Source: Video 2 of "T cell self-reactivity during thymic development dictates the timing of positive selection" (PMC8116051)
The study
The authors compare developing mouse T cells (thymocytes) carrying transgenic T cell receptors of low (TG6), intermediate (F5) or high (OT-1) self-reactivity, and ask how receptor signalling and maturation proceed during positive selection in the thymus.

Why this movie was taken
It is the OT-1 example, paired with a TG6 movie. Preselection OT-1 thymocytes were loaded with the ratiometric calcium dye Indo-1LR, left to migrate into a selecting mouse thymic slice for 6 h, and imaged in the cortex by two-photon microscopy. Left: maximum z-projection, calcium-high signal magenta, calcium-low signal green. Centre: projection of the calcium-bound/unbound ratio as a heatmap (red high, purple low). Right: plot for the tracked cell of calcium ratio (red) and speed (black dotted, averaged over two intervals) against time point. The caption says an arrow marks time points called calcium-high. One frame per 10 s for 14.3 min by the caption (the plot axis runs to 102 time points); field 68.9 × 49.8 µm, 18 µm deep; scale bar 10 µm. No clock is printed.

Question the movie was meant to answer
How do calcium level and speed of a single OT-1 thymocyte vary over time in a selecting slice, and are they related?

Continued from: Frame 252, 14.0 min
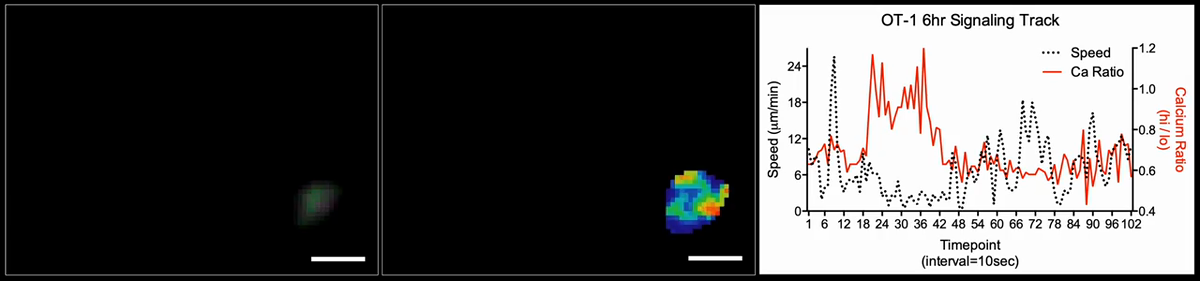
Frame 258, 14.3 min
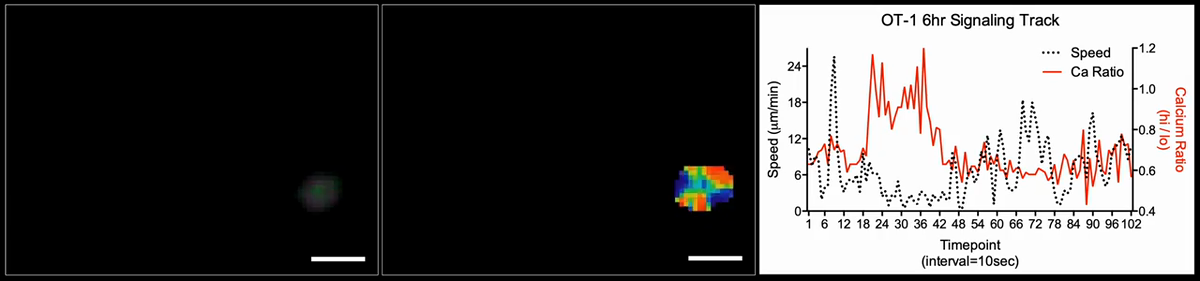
The thymocyte continues the move it began at 14.0 min, drawing its rear in until the elongated body is nearly round. It travels about 2–3 µm in 20 s, mostly in the first step, close to the plotted 9 µm/min. As in earlier bursts, myosin II contraction is probably bringing up the rear before actin drives another extension.

High ratios cover two large edge areas in the last frame, matching a plotted spike to about 0.8. No arrow appears, the cell is dim, and the next plotted value falls below baseline, so noise is likelier than receptor signalling. The plot runs past this frame: speed soon reaches about 16 µm/min, without another sustained calcium rise.

Overall, this OT-1 cell shows one calcium-high episode of nearly four minutes within a reversible arrest. In the image plane its advance ended shortly before calcium rose, and the arrest outlasted the episode. It also made short pauses near baseline calcium. Sustained signalling thus accompanies stopping, but slowing alone does not report signalling. One track cannot establish cause or fate.

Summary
A preselection thymocyte surveys the cortex by actin-driven crawling while its T cell receptor samples self-peptide on MHC class I. Strong engagement is known to release stored calcium and open Orai channels, and raised calcium tends to halt migration. Indo-1LR reports only the calcium step; receptor, ligand and presenting cell are unseen. This OT-1 cell first stretched, recoiled and crept at a baseline ratio near 0.6–0.75 (0–3.0 min). Its advance in the image plane ended at about 2.8 min. Calcium then rose across most of the cell to above 1.1 by 3.3 min, and plotted speed fell to 1–3 µm/min by about 4 min. The ratio fluctuated at about 0.8–1.2, with further peaks at 3.8, 5.6 and 5.9 min, and was back near baseline by about 7.0 min. The cell lingered until about 7.6 min, restarted haltingly and resumed directed migration by 9.6 min. It then alternated runs (11.3–12.6 min) with pauses (about 10 and 13–13.8 min), without another sustained calcium rise. Probably it met a stimulatory ligand, stopped, then returned to scanning, as described for positively selecting thymocytes, which signal transiently during migratory pauses (PMC11232887).

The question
The movie answers this partly. Calcium and speed are inversely related during the one sustained episode: the ratio is high from about 3.1 to 6.8 min, while speed falls from 6–8 to mostly 1–3 µm/min (3.3, 5.1 and 7.0 min notes). Faster runs, at 10–18 µm/min, occur near 0.6 (11.6–12.6 min). The link is not one-to-one, because the cell also slows near baseline (0.6, 2.4, 10.1 and 13.5 min). The order at onset is unsettled: travel in the image plane stalled about 20 s before the ratio rose, whereas plotted speed, which may count depth, fell about 40 s after. Each plotted speed also matches movement over the following 20 s, so small offsets between the curves carry little meaning. The dim cell makes single ratio values noisy. One episode in one cell cannot show cause, typical duration or episode frequency, and says nothing about TG6.

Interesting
1. Restarting lags the return of calcium to baseline by about 40 s for the first step and over a minute for steady movement. Stopping shows no clear lag: the cell may have paused before calcium rose. Contact or adhesion could begin the stop and calcium prolong it, with lost polarity holding the cell after signalling fades. Confidence is moderate for the restart lag, low for order at onset and mechanism. Aligning many three-dimensional tracks to calcium onset and offset, with LFA-1 blockade or optically triggered calcium entry, would test it.

2. Calcium fluctuates within the episode, with repeated whole-cell peaks, the highest about a minute before shutdown. This could mean renewed receptor engagement or cycles of store release and refilling, but single peaks may be noise. Confidence is low. Faster imaging with a brighter sensor, plus acute MHC class I blockade or Orai inhibition, could separate these.

3. Brief pauses near baseline calcium often accompany rounding and a new heading. They may be intrinsic repolarisation, stromal obstacles or undetected weak signals. Confidence is moderate for the pattern, low for its cause. Comparing pauses in MHC class I-deficient slices, with labelled stroma and F-actin, would test it.

